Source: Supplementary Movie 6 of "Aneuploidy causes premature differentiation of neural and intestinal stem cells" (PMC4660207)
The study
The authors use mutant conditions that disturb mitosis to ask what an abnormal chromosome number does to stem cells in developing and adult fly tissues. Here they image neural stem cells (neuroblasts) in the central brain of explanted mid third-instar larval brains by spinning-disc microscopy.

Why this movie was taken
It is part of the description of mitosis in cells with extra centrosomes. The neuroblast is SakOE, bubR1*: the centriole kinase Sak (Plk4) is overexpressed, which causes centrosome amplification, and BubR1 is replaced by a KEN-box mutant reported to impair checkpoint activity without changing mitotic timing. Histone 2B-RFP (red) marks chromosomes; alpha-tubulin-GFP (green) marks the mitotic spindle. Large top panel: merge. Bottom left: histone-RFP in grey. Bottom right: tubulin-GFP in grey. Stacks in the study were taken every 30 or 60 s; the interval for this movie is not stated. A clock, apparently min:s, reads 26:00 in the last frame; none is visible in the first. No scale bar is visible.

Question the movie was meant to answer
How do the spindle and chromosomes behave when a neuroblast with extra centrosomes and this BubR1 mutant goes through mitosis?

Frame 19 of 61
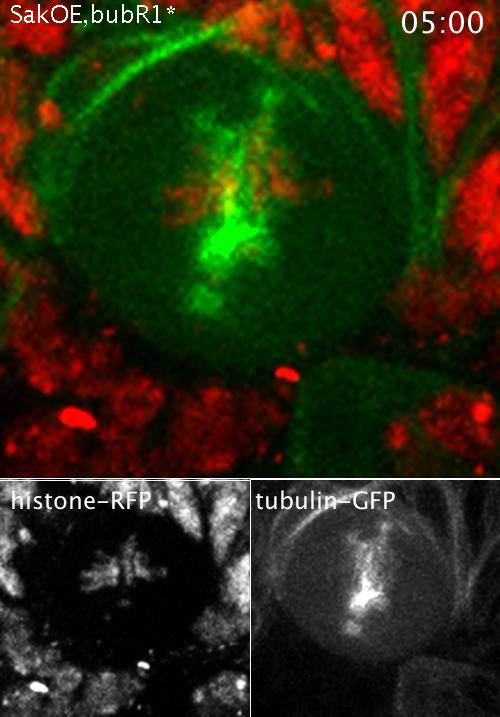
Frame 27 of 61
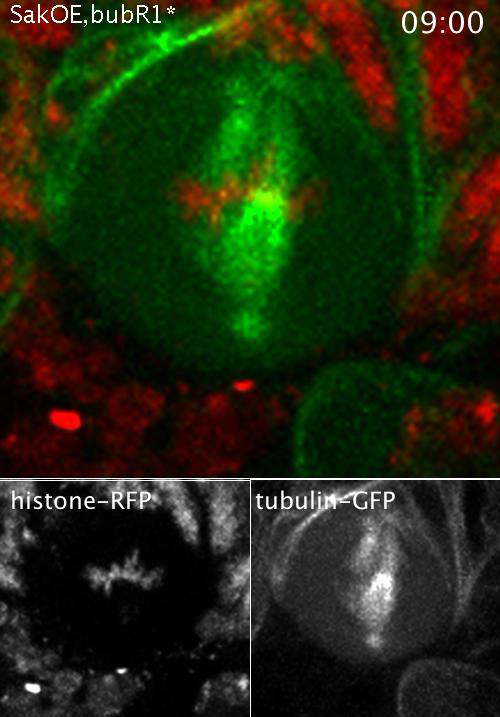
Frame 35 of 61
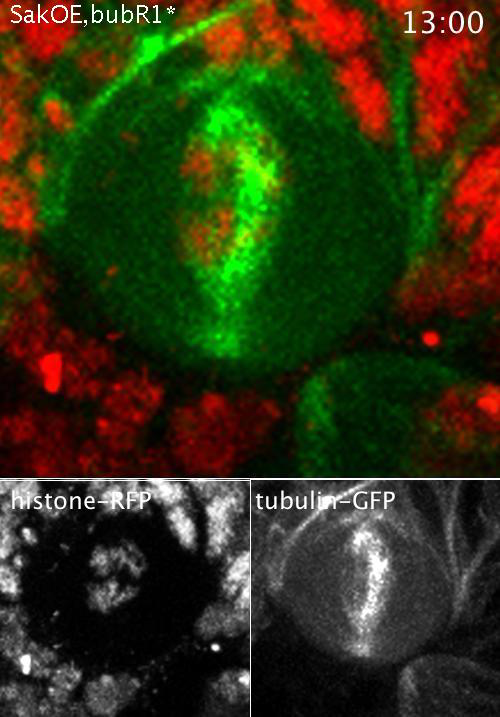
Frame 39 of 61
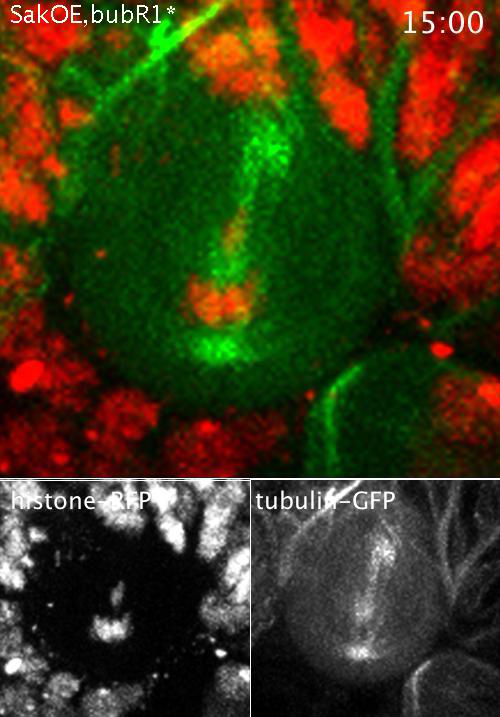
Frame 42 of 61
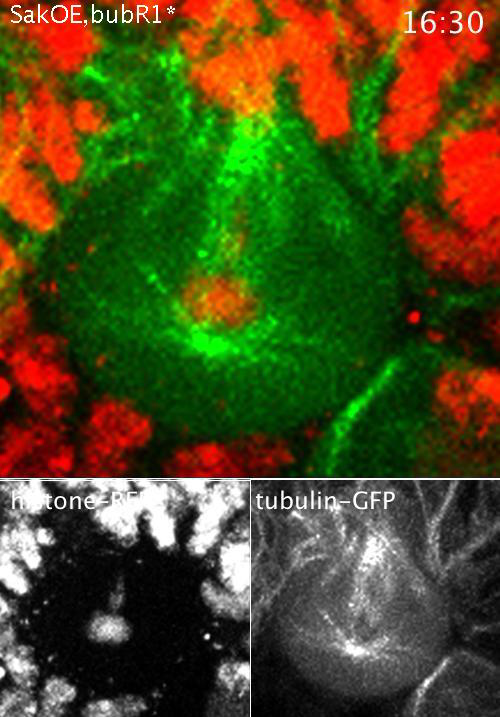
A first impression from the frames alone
A dense tubulin body leaves one half-spindle, crosses the chromosome plate and ends near the daughter side. Seen: the brightest tubulin is a compact mass inside the neuroblast-side half-spindle (03:30-07:00), separate from the weaker cap at that pole. It touches the plate around 08:00-09:00, overlaps it from 10:30 to 12:00, lies along one side of the separating chromatids at 13:00, and sits just behind the daughter-side chromatids from 14:00. A compact knot is at the furrow at 19:00 and has largely gone by 20:00. A pole-associated aster would normally stay with its pole. Inference: an extra centrosome may be trapped inside the spindle and carried across the plate, which could move it toward the daughter and lower the stem cell's centrosome load. Alternatively, a metaphase bundle dissolves and an unrelated central spindle forms; the frames cannot show that it is the same object throughout.

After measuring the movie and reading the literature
Bright spindle mass reaches plate; crossing unproven
In one fly neural stem cell with extra centrosomes, a very bright mass of spindle tubulin sits on the stem-cell side and its brightest part moves up to the chromosome plate, but whether the same material then crosses to the daughter side, and whether it holds a centrosome, cannot be told from this movie.

Two tests that would decide this finding cannot be run here: marking centrioles, and marking the tubulin to see whether the metaphase mass and the anaphase knot are the same material. A third, asking whether bulk tubulin shifts across the plate, was run and is uninformative: simulated transfer of the hot spot moves the centroid by only about 5 px, within the scatter.

What is seen, in one cell, is this. Four asters are visible at envelope breakdown. From about 03:00 the brightest tubulin is inside the stem-cell half of the spindle, away from the pole. In 14 of 14 frames from 05:30 to 12:00 this inner region outshines the pole by 1.22 to 2.01 fold; in wild type the ratio is 0.84-1.08 and in SakOE 1.11-1.23 (one movie each, clipped display). Its brightest part advances from 55 px below the chromosomes to the plate by frames 33-34, with a brief reversal. That half of the first reader's account holds. SakOE alone shows a milder, less fixed inner brightness, so the feature may be an extreme of something common.

The centrosome reading is disfavoured, not excluded. At 02:30 the body appears near the chromosomes while both visible lower asters lie behind it, and at 03:30 they form a polar doublet separate from it. By 08:00-13:00 it is a ribbon. But an aster that was really two could have split.

The last leg is open. In anaphase a two-lobed midzone appears, as in wild type, and neuroblast central spindles are known to shift toward the daughter by telophase (PMC4544045). I think the knot near the daughter is most likely half of that midzone (about 60%). Evidence against this: here the daughter lobe is stronger in 7 of 7 frames, whereas in wild type the stem-cell lobe is stronger in 5 of 7; the bias appears within about a minute of separation; and the kymograph path looks continuous. A bundle, without a centrosome, inherited into the midzone is a fair rival (about 20%); a carried centrosome is about 8%.

Fig. 1g shows the same cell with the one-sided tubulin at 11:30 and 13:30, but the authors remark only on lagging chromatids; the supplement text has nothing on it. What remains new is one cell's lopsided metaphase mass and early daughter-biased midzone, with cause untested and no claim beyond this cell.

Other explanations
1. Same non-centrosomal bundle carried into the daughter-side midzone (about 20%). For: continuous kymograph path; daughter lobe stronger in 7 of 7 frames, unlike WT. Against: ribbon shape and a fall in signal at f36-39; no photoconversion.
2. Extra centrosome trapped and carried across the plate (about 8%). For: SakOE, compact mass, approach to the plate; an aster that was an unresolved pair could split at f13. Against: both visible lower asters lie behind the body at f14 and f16; elongated ribbon later; no distinct radial array seen around the f36-41 knot.
3. One lower aster weakens or is absorbed in the spindle without crossing (about 9%). For: right member of the f16 doublet is a weak lobe at f17 (y 264, x 260) and not separate after; Fig. 1c legend invokes inactivation in SakOE. Against: no centriole marker.
4. Focus, clipping or display scaling as the full cause (about 3%). Against: trend over some 20 frames; they do limit continuity claims.
A parallel second spindle, as in PMC9485224, is compatible with the hollow spindle at f32-35 and could accompany 1; no second pole pair or plate is seen.

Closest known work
PMC4544045 (opened by search terms), nearest: neuroblast central spindle is symmetric 2-3 min after anaphase onset and has shifted basally onto the furrow by about 5 min. Same: midzone density ends at the daughter-side furrow. Differs: no extra centrosomes, no metaphase body described in the passages read; here daughter bias is visible by about 1 min. Left as new: one cell with a one-sided metaphase mass and an early daughter-biased midzone.
PMC4660207 (source, opened): same cell shown, feature not described; clustering and inactivation known for SakOE.
PMC9485224 (opened by search terms): extra centrosomes from cell fusion give parallel or interconnected neuroblast spindles; no transfer across the plate in the passages read.
PMC3898610, PMC4042853 (not opened, abstracts): non-centrosomal microtubule pathways in Drosophila spindles. The SakOE paper cited as ref. 12 was not found in the search and not read.

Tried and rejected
Withdrawn: my earlier claim that bulk tubulin staying put argues against crossing; a simulated transfer in a check shows the test could not have seen it. Narrowed: WT midzone as full match, because its lobe bias is mostly opposite (5 of 7 frames). Corrected: the claim that WT and SakOE never show an inner maximum; WT f20 peaked in decile 2 and SakOE f14-19 in deciles 3-6, though with lower contrast (ratio at most 1.08 and 1.23, against up to 2.01). Rejected: simple identity of the body with the visible inner lower aster, after zooming on f13-16. Clipping as the cause: positions were used. A furrow-width profile in a check returned nothing and is not used.

